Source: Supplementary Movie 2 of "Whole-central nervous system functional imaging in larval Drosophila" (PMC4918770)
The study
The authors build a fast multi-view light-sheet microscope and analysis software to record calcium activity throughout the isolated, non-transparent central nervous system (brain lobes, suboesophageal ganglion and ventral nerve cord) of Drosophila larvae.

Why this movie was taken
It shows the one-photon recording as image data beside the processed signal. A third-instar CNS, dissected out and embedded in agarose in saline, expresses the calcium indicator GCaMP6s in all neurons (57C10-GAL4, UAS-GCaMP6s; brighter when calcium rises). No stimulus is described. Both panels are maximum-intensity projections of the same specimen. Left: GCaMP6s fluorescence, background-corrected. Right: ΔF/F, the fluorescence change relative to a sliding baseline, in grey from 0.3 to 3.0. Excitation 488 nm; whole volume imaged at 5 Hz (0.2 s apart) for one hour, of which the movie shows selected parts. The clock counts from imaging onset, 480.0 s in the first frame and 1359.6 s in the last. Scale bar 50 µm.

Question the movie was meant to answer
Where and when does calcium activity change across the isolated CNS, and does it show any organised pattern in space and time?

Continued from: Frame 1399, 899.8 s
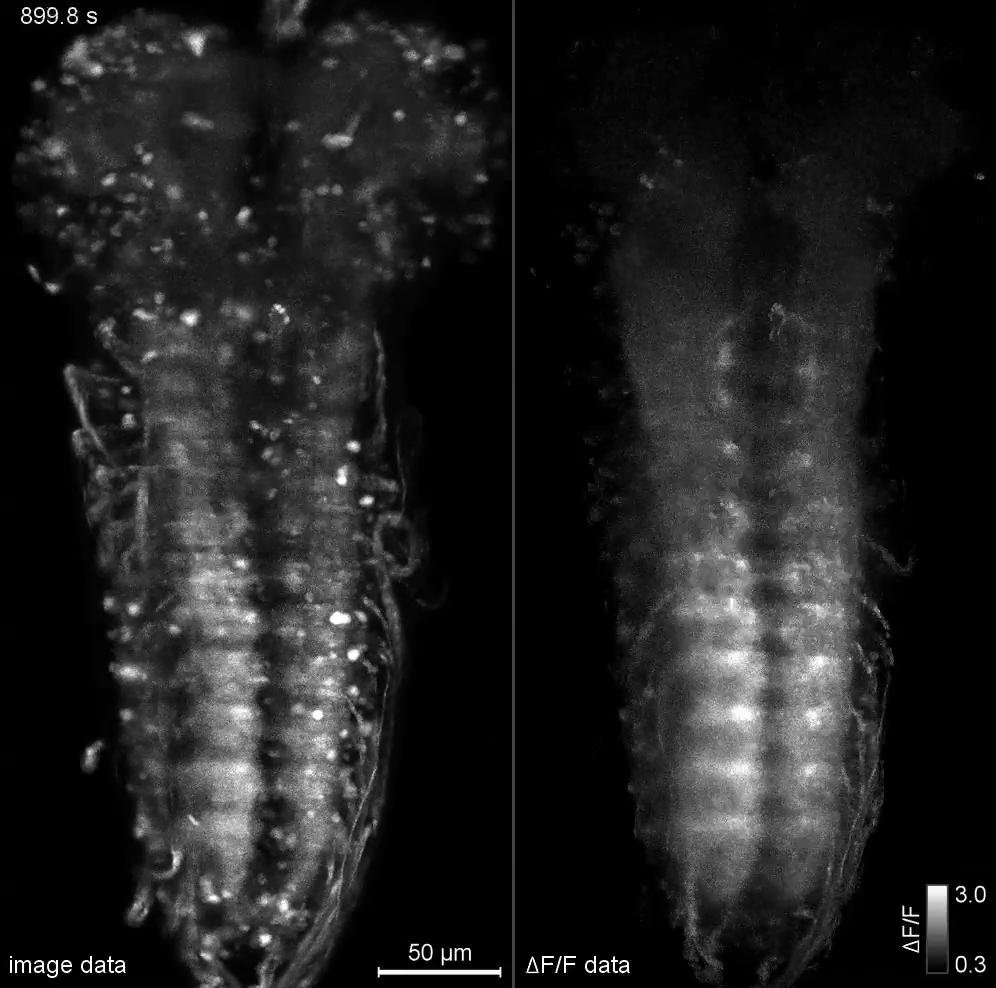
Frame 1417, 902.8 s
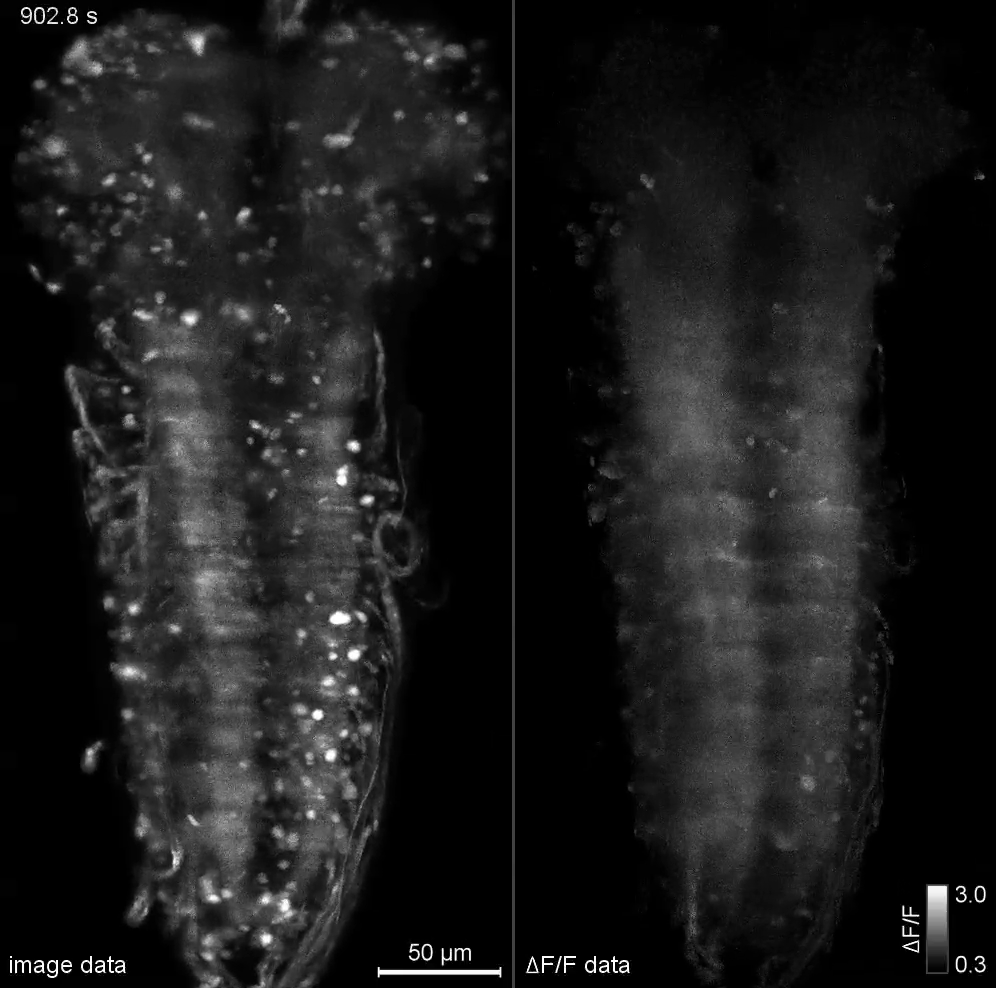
The cord completes its forward-type wave: the active front runs out of abdomen and ends in the thorax, while the segments behind it shut down in order. By 900.8 s the posterior bands have dimmed and anterior abdominal neuropil has brightened on both sides. At 901.8 s the hind abdomen is weakening, and at 902.8 s the lateral thoracic neuropil is among the strongest signals left. The peak crosses the abdomen in about two seconds, and about four separate the first hind-end rise from the thoracic peak. Even so, activity in each segment lasts several seconds, slower than the roughly one-second wave of a crawling larva, as in other isolated preparations (PMC4637366).

Thoracic neuropil, raised early, rises further as the front arrives, so it probably receives both an early drive and the wave itself.

The posterior nerve roots dim as their segments do, supporting the motor-output reading. Scattered posterior somata now stand out because the neuropil around them fades, though slow somatic calcium may also contribute. Small cell groups at the lobe bases climb during the wave rather than ahead of it, so they are unlikely to start it.

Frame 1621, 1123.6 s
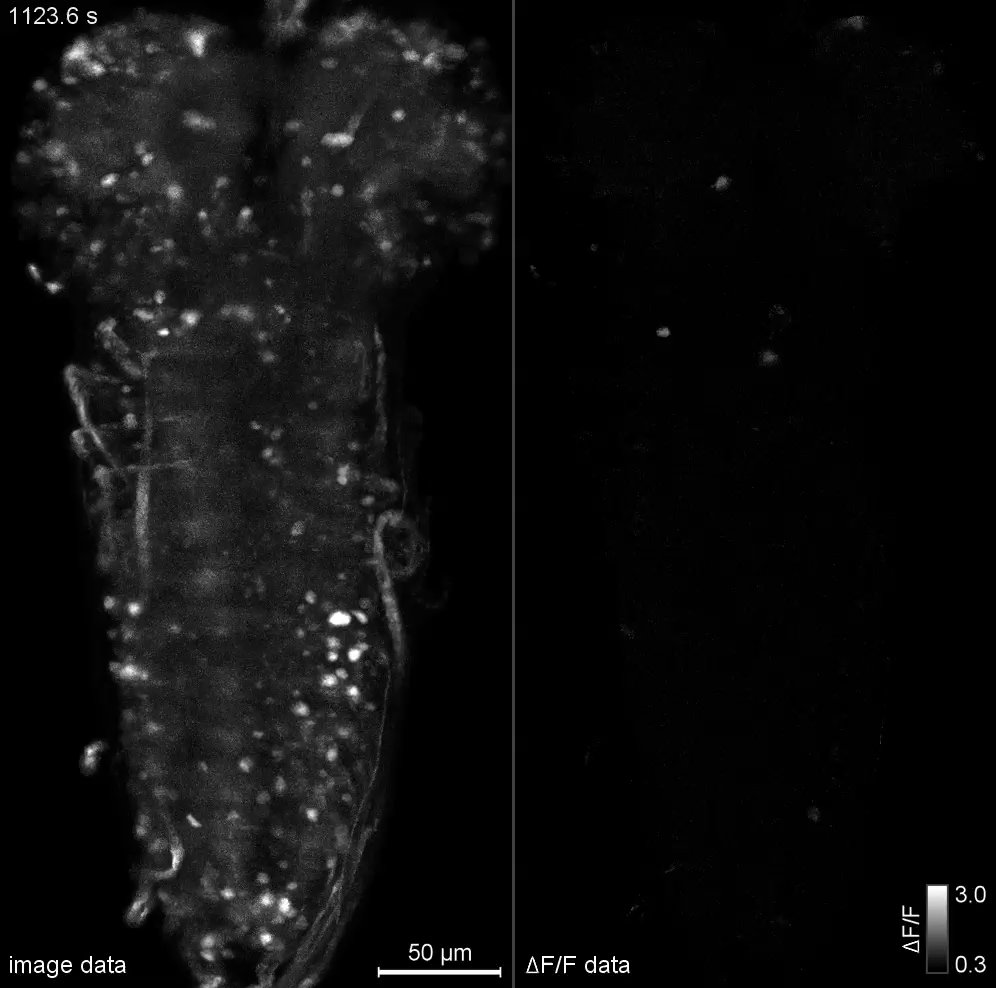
The cord ends its forward-type wave without a visible successor and returns to silence. Posterior neuropil falls first, while thoracic and anterior abdominal neuropil stays highest at 909.8 s, weakens by 916.8 s and is essentially gone by 923.8 s. This roughly 20 s tail is longer than GCaMP6s decay alone would probably give, so some firing likely continues anteriorly.

Midline and edge somata again lag: they stand out at 909.8–916.8 s and are mostly faded by 929.8 s, while a few lateral posterior somata persist.

The movie then skips to 1116.6 s, with the neuropil silent. Single neurons nonetheless fire: a thoracic midline cell is active throughout the next seconds, and by 1123.6 s a lateral thoracic soma and a medial cell near one lobe's base join it. A cell at that same lobe position was also active after the wave. Such isolated activity evidently does not require a cord-wide bout; whether it precedes the next one is unknown.

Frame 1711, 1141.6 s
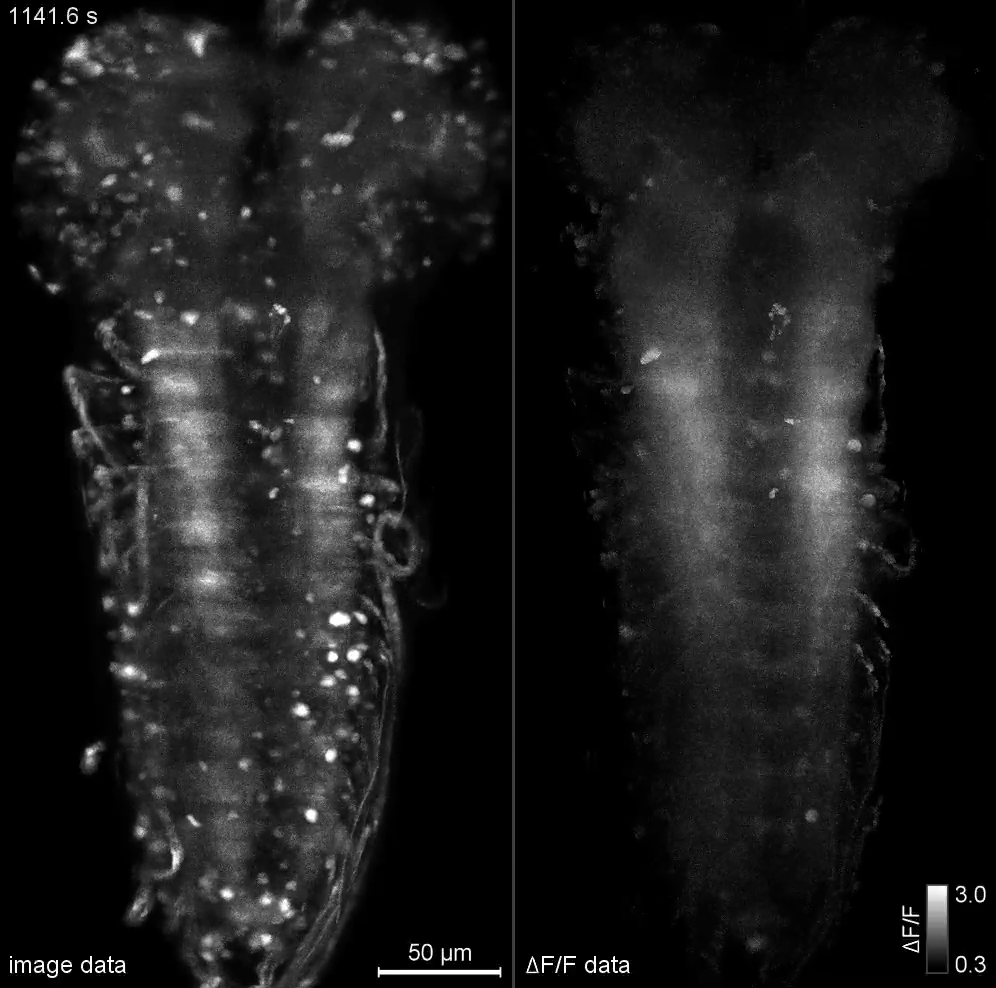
The cord begins another anterior-first bout, but this one ramps up slowly and draws in the brain weakly. Neuropil is barely above baseline at 1129.6 s; by 1132.6 s thoracic and anterior abdominal segments rise on both sides, then strengthen for about nine more seconds while the hind abdomen stays weak. One side is stronger around 1137 s, then the two even out by about 1140 s, so the halves are driven unequally at times. The raised region reaches further back mainly as amplitude grows, without a travelling peak, so this resembles building shared drive more than a wave. It may again prime a posterior bout.

Suboesophageal and brain-lobe neuropil brightens faintly on both sides, at most alongside the cord, as during earlier strong bouts. Ascending input or common modulation could explain this; light scattered from the bright cord may add to it.

The isolated lateral thoracic soma fades before the ramp, and the medial lobe cell fades as it builds, so neither sustains the bout. The suboesophageal-border structure is faintly active beforehand, keeping an early role possible. Abdominal nerve roots brighten on one side by 1138.6 s, suggesting that motor output has begun.

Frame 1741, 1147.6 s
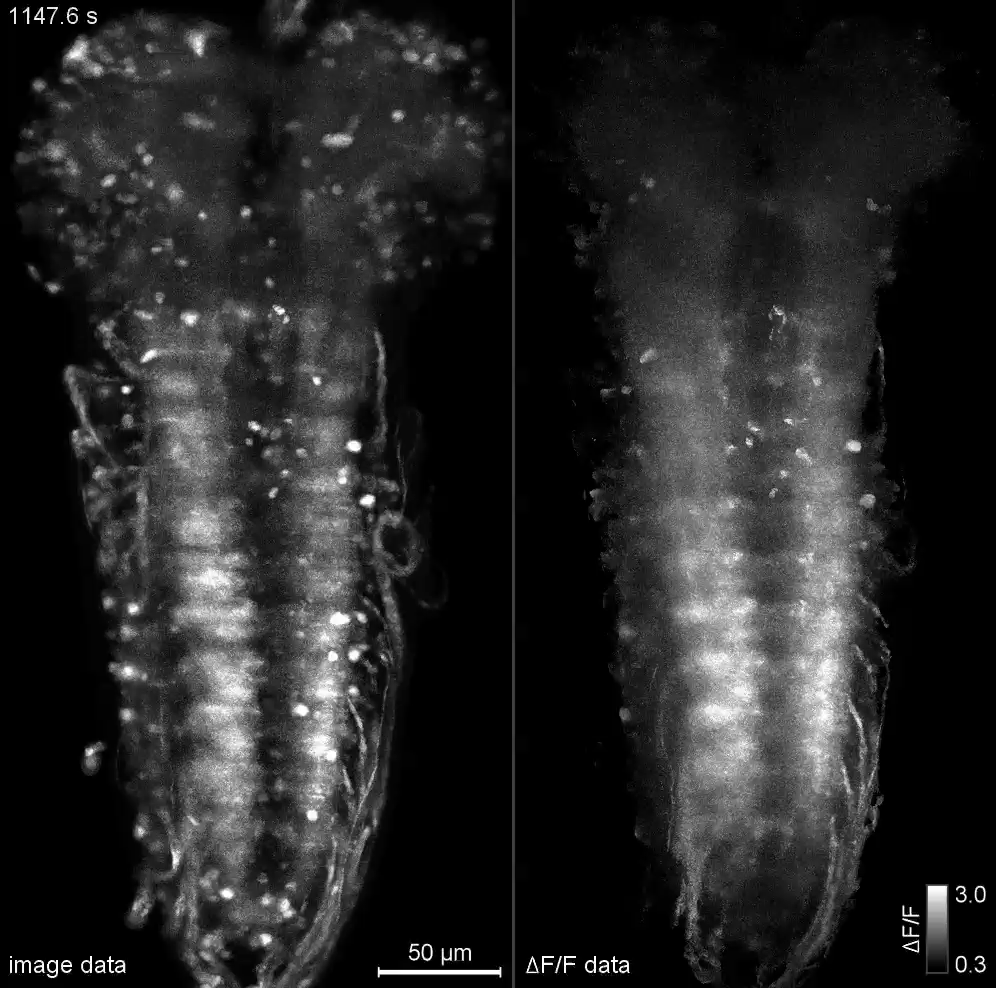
The cord turns its slow anterior ramp into a backward-type wave, so the posterior bout I suggested did not come first. Thoracic and anterior abdominal calcium sags until about 1144.6 s. Anterior abdominal neuropil then rises steeply on both sides at 1145.6 s, mid-abdomen follows at 1146.6 s, and by 1147.6 s the peak lies in more posterior segments. Neuropil behind the front dims while the hind tip stays weak, so the peak travels rather than merely broadening. Each segment probably excites the next one behind it. An anterior ramp can therefore precede waves in either direction, and what selects the direction is not visible.

Nerve roots beside the posterior cord brighten on both sides before the hindmost neuropil. They probably carry motor axons of more anterior segments, since abdominal nerves run backward along the cord.

Several midline somata brighten from about 1146 s, after the launch. Brain and suboesophageal neuropil stays faintly raised through the wave, with a small suboesophageal dip near 1144.6 s that matches the thoracic sag, so it follows the anterior cord rather than the travelling front.

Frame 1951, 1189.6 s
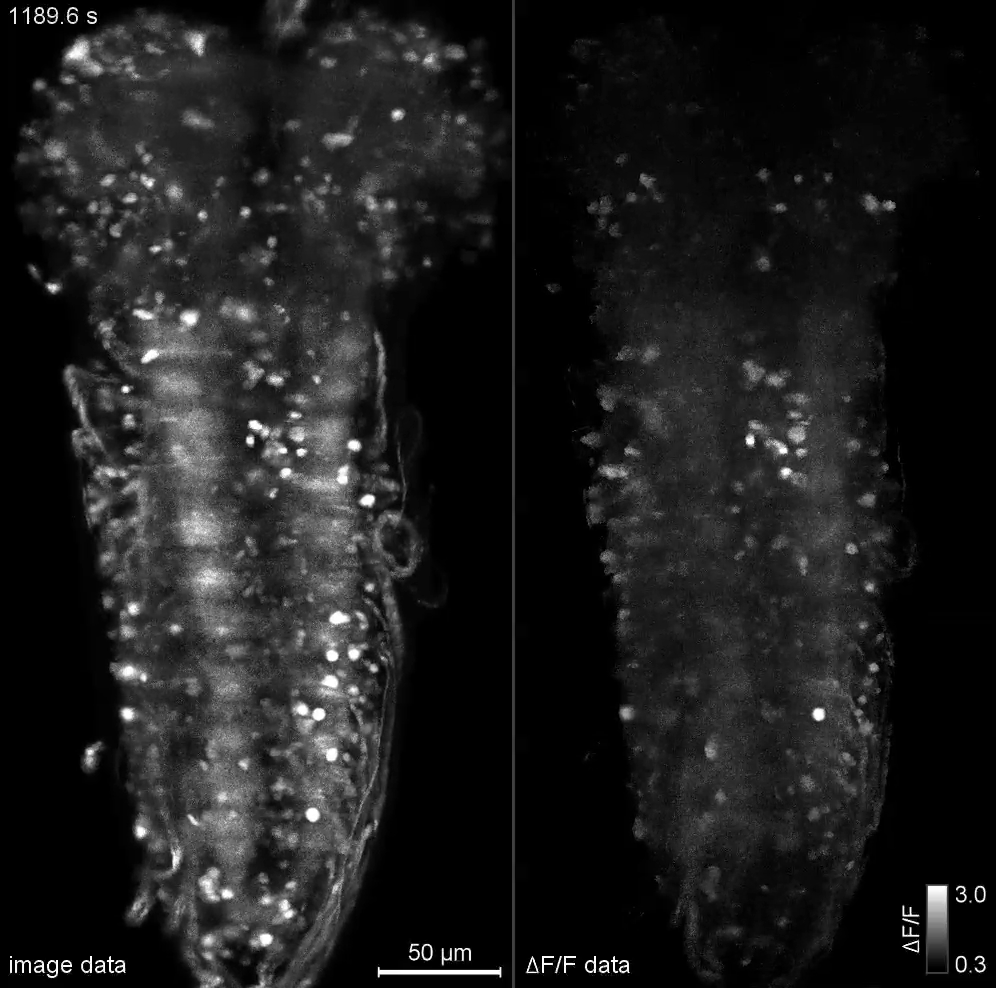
The cord completes its backward-type wave and launches three more, then falls quiet. The first peak reaches the hind abdomen at about 1148.6 s. After a pause, fronts start in anterior abdomen near 1163.5, 1172 and 1182.5 s and reach the hind abdomen in about 2.5 s each; by 1189.6 s neuropil is weak, with a fading anterior remnant on one side.

Between waves, thoracic and anterior abdominal calcium alternates: one side is clearly stronger near 1155 s, the other near 1159–1165 s, the first again near 1169 and 1178 s, and the other near 1188 s. The two halves can thus be driven in turn despite their coupling. In other isolated preparations such asymmetry often accompanies backward waves, resembles turning, and is lost when the brain and suboesophageal ganglion are removed (PMC4637366). A similar descending influence is possible here but not shown.

Midline and edge somata strengthen through the waves and remain bright as neuropil quietens. Posterior-tip cells peak around 1168.6–1180 s, then fade before the midline group. One posterior soma, absent from ΔF/F at 1147.6 s, climbs and stays high, probably through prolonged firing. Cells at the lobe bases persist while faint brain-neuropil activity declines.

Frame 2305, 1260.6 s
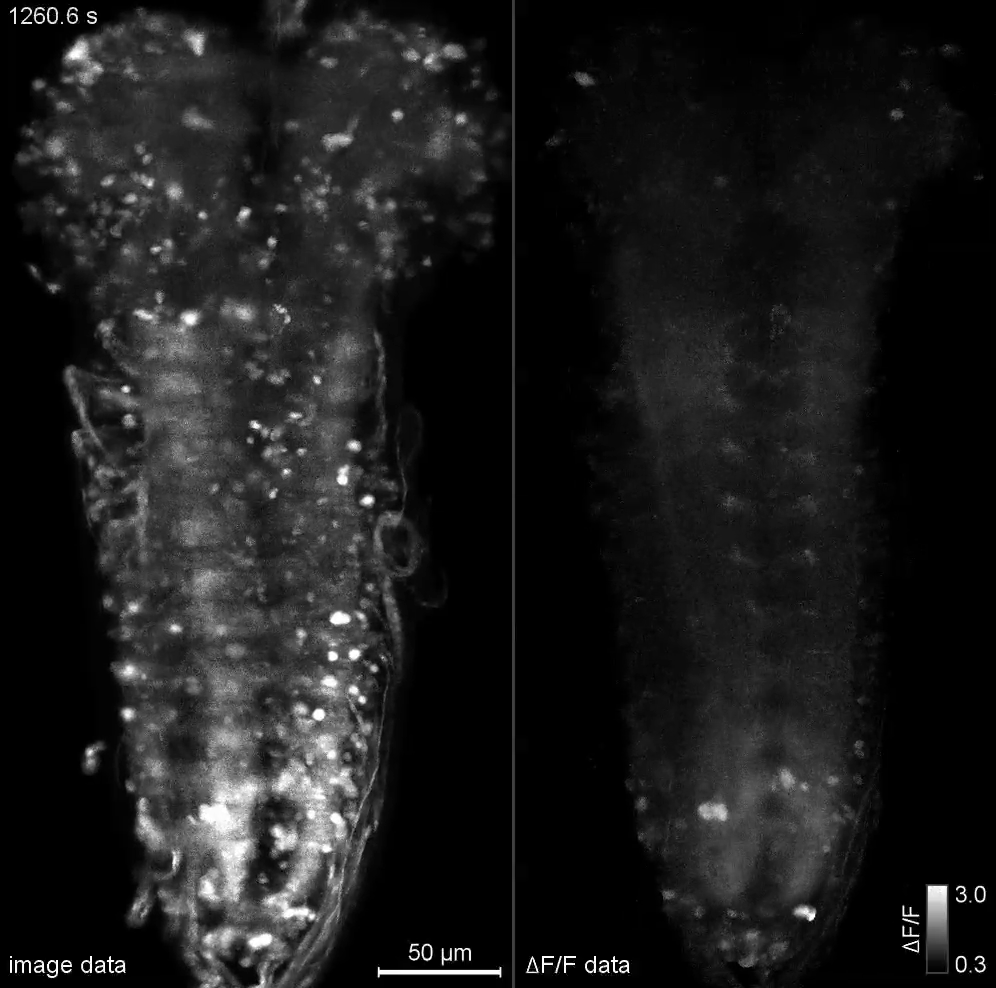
The cord sends one last weak backward-type wave at about 1198–1201 s, falls silent, and then switches to repeated forward-type waves. Midline and edge somata fade through 1213.6 s, the persistent posterior soma drops too, and almost nothing remains in ΔF/F at 1224.6 s.

From about 1226 s the hind end lights first, on both sides, and the peak moves to anterior abdomen by 1231 s. Further waves follow near 1240 and 1253 s, and hind-end neuropil is rising again at 1260.6 s. The waves repeat roughly every 12 s. Each weakens as it advances, and a smaller, faster burst follows the second near 1245 s. Before the later waves the hind end brightens for several seconds before the front leaves. Other work describes such preparatory activity in the hindmost segments (PMC10409504).

Left and right stay nearly matched, unlike in the backward series. Small paired patches flanking the midline light in segments ahead of the active hind end, probably homologous neurites. Tip somata become strong from about 1240 s, and a posterior cell group strengthens by 1260.6 s. Midline and edge somata are only weakly recruited, so they do not follow every bout. Nerve roots brighten modestly with the waves, and brain neuropil stays near baseline.

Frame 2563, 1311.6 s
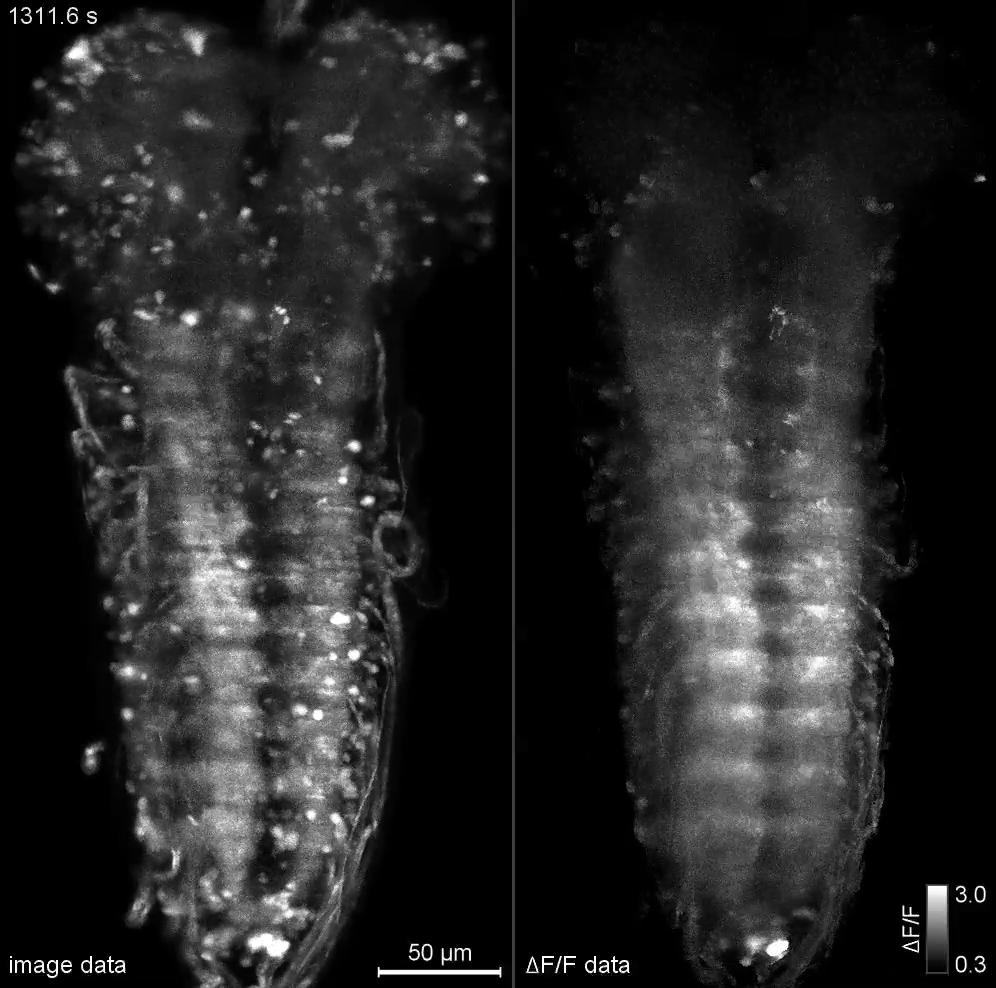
The cord sends two more forward-type waves in the same series, goes silent, then starts a stronger series. The hind-end rise at 1260.6 s becomes a wave whose peak reaches the anterior abdomen by 1266 s; the next passes from about 1275 to 1277.5 s. Neuropil then fades, with almost nothing left by 1294.6 s. The posterior cell group holds its calcium to 1277.6 s, then decays.

From about 1301 s hindmost and thoracic neuropil rises on both sides. The peak leaves the hind abdomen near 1304.7 s and reaches the anterior abdomen by 1307 s. The mid-abdominal peak at 1311.6 s belongs to a second, faster burst: it rises over many segments almost together and is weak at the hind end. So it is not the same wave arriving late. Nerve roots light with both events, suggesting motor output, and more strongly than in the previous series.

The paired patches flanking the midline light while the hind end is active, in segments ahead of it, in both series. They are probably neurites driven by long-range ascending input that may prepare those segments. Tip somata brighten strongly, while brain-lobe neuropil stays only faintly active.

